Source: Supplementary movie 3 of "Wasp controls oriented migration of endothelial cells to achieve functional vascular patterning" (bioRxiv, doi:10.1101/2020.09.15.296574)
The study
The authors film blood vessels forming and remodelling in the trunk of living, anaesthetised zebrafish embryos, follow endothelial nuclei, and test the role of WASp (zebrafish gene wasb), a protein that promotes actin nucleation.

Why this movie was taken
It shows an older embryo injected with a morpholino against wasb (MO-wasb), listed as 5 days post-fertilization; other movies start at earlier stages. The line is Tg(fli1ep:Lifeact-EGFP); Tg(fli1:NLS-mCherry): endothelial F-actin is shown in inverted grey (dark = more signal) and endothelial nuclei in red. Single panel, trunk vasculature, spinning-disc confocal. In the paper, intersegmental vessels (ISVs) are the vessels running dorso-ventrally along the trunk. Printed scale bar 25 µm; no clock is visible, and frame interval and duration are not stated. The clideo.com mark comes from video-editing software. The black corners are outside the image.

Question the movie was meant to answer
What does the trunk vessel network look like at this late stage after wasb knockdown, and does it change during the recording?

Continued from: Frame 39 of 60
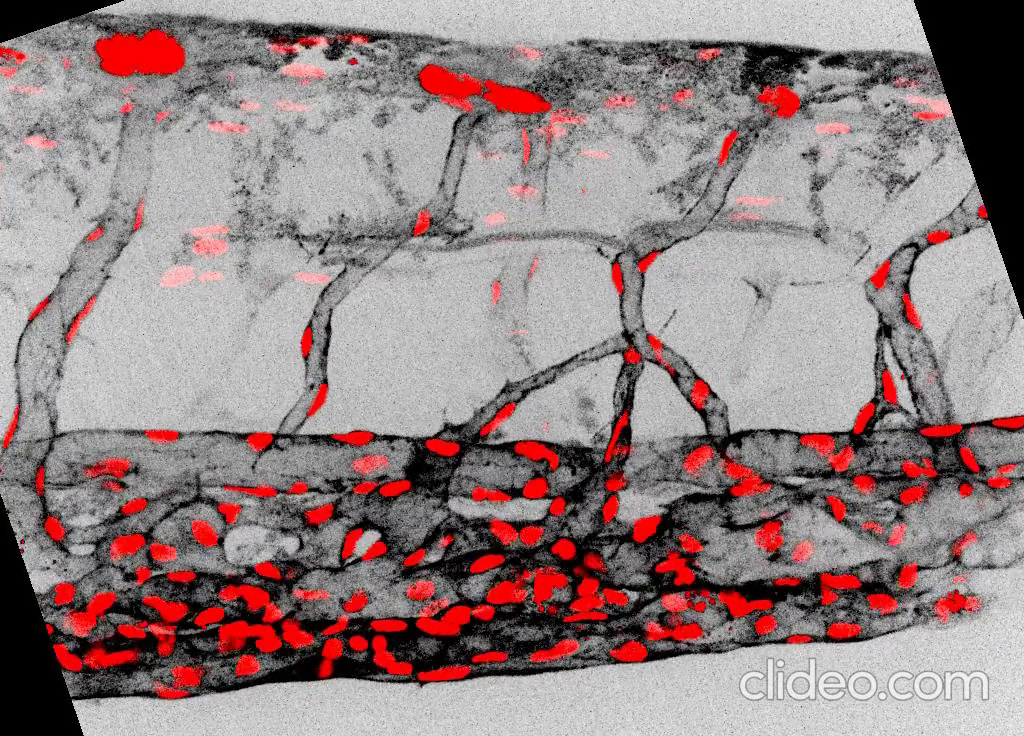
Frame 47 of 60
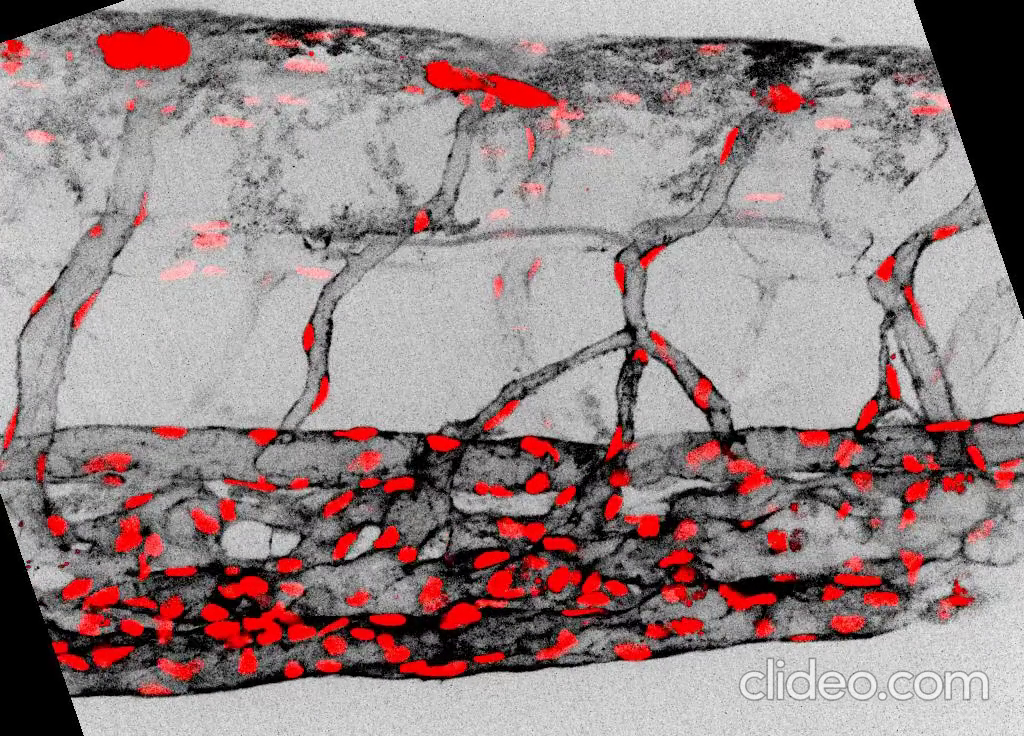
The narrower limb of the doubled root keeps regressing, while the central roots only exchange small movements. Its upper stretch is now a strand under 2 µm wide and paler than before, still joined to the ISV above and with its nucleus staying near the aortic end. The wider limb, without a clear nucleus along its shaft, keeps its width, so it is being maintained.

In the central ISV, the spindle-shaped nucleus at the middle root's base slips about 7 µm back toward the plexus early, then climbs again and shortens into a wedge at the root's mouth. It is shuttling, not emptying or filling the root. The nucleus at the branch point, formerly elongated, has rounded up and settled into the top of that same root. The filopodium at the branch point persists through the interval and is merely faint in its last frame.

The plexus scaffold is less static than it looked. A small unlabelled gap between its channels enlarges slightly, and a larger gap clears of Lifeact haze and is then crossed by a thin Lifeact-positive strand, probably an endothelial process. Whether it will become a vessel is unknown. Probable blood progenitors keep regrouping.

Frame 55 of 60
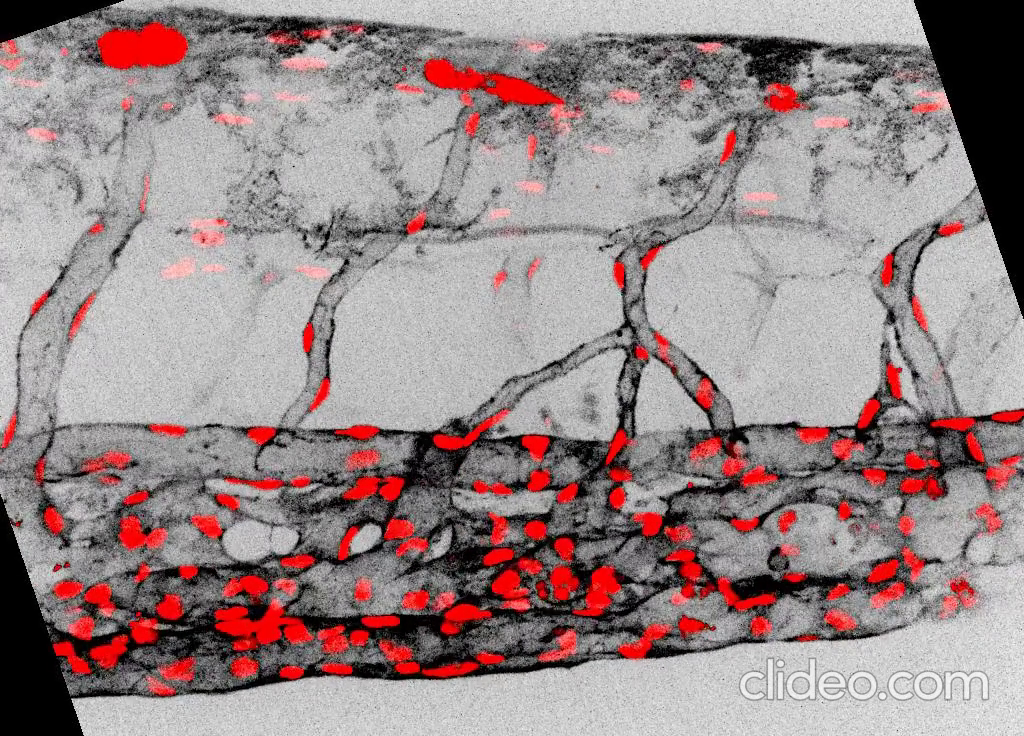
The narrower limb of the doubled root is close to losing its upper connection. The link above its nucleus pales by roughly half over this interval, while nearby vessel walls fade little, so bleaching alone does not explain it. Its nucleus stays near the aortic end. In the wider limb, the nucleus at the top sits slightly lower, and that limb persists.

In the central ISV's oblique root, the nucleus first climbs a few micrometres, then slides back and, in the last step, draws into a thin spindle that touches or overlaps the nucleus at the root's base. It is probably squeezing along the wall toward the band that crosses the aorta. All three central roots stay attached.

The single-rooted ISV next to the central one gains a nucleus at its dorsal end. It emerges beside the dorsal longitudinal vessel and moves down stepwise over several frames, so it probably migrates in.

In the plexus, the strand across the larger gap breaks about midway, then spans it again and weakens, so this is a dynamic endothelial process, not yet a stable bridge. The neighbouring small gap widens, and a curved nucleus lines its edge.

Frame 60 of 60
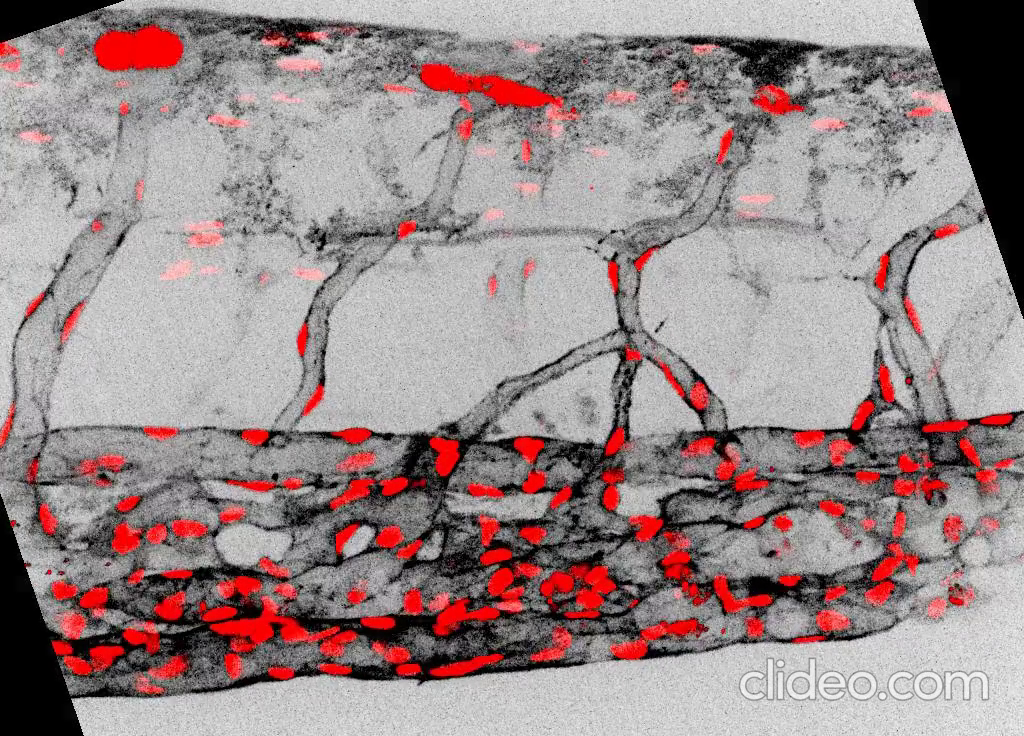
One surplus connection has almost regressed. The narrower limb of the doubled root now reaches the ISV above only by a barely detectable thread, while its nucleus remains near its foot on the aorta. The wider limb stays open. Pruning can therefore proceed after wasb knockdown, at least in this limb, though final separation is not resolved.

In the central ISV, an endothelial cell has probably left the shaft of the oblique root through its base. The stretched nucleus disappears from the root in the first step, while an elongated nucleus appears just below the base nucleus, within the actin-rich band crossing the aorta; it may instead have pushed the base cell onward and taken its place. The displaced nucleus later moves back against the base nucleus. The shaft shows no nucleus, yet both walls and attachments remain.

In the opposite outer root, the upper nucleus slides toward the aorta and stretches beside the lower one. The branch-point filopodium is still present.

The plexus strand holds for a few frames and then fades, so its two spaces nearly merge by the end.

The three central roots persist. That would fit slow or impaired pruning, but there is no matched control and the duration is unknown.

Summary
The trunk network carries blood between the aorta and vein through ISVs. In normal embryos, endothelial cells leave surplus ISV roots so each vessel resolves as artery or vein. At 5 days after wasb knockdown, the central ISV has three roots and its neighbour a doubled root (frame 1). The three central roots stay attached through frame 60. In the doubled root, the narrower limb, probably the aortic one, thins from about 5 to 2 µm by frame 39 and ends joined above only by a barely detectable thread (60), while the wider limb broadens slightly.

Their cells are not still. A nucleus in the oblique central root climbs about 10 µm (7–9), drifts back, and finally exits through the root's base (55–56). Two endothelial cells divide: one beside the middle root's base (24–25), one above the doubled root's fork (28–29). A nucleus climbs the wider limb to its top (by 39), and the middle root's base nucleus shuttles.

The plexus stays busy: a strand across one gap forms, breaks and re-forms (47–58), while probable blood progenitors move. The frame interval is unknown, so I cannot give durations or speeds.

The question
Largely answered. The late network remains connected, with apparently lumenised single ISVs beside ISVs that keep surplus roots. No new root forms, and the central ISV's three-way wiring does not change. The network is not static, though: one limb of the doubled root nearly disconnects (26–60), nuclei move or leave shafts (39, 56), and plexus gaps are reshaped (47–60).

Persistent roots at 5 days fit delayed or impaired pruning after wasb knockdown, but do not show it, and the regressing limb shows that pruning is not abolished. The study's control movie begins at 26 hours and is not stage-matched. WASp activity, the extent of knockdown and flow are not measured. The plexus signal pales overall, but the narrower limb's link fades far more than nearby vessel walls, so bleaching alone does not explain its loss.

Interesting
1. The narrower limb appears to prune during the movie. Its upper part narrows while its nucleus stays near the aorta, and the other limb widens from about 6.6 to 7.7 µm. Lumen collapse before cells leave is one known pruning route (PMC4401649), perhaps here because flow shifts to the wider limb. I am confident of the thinning, less so of complete detachment, and only guess at flow. Junction and flow imaging, with wasb mutants and matched controls, would test it.

2. Root shafts without a clear nucleus stay open: the wider limb (frame 39 onward) and the oblique central root (56 onward). Flow, or cell bodies reaching in from outside, may sustain them, so nuclear exit need not mean cell exit. Dorsal movement in the wider limb also matches normal upstream migration in venous ISVs (PMC6294260). Mosaic membrane labelling with blood tracers would help.

3. Both divisions show actin-dense rounding and then two nuclei in a single step (24–25, 28–29). I am confident they are divisions. They suggest that cytokinesis needs little WASp, but that holds only if knockdown persists at 5 days, when morpholinos usually wane; a measure of WASp protein would test it.

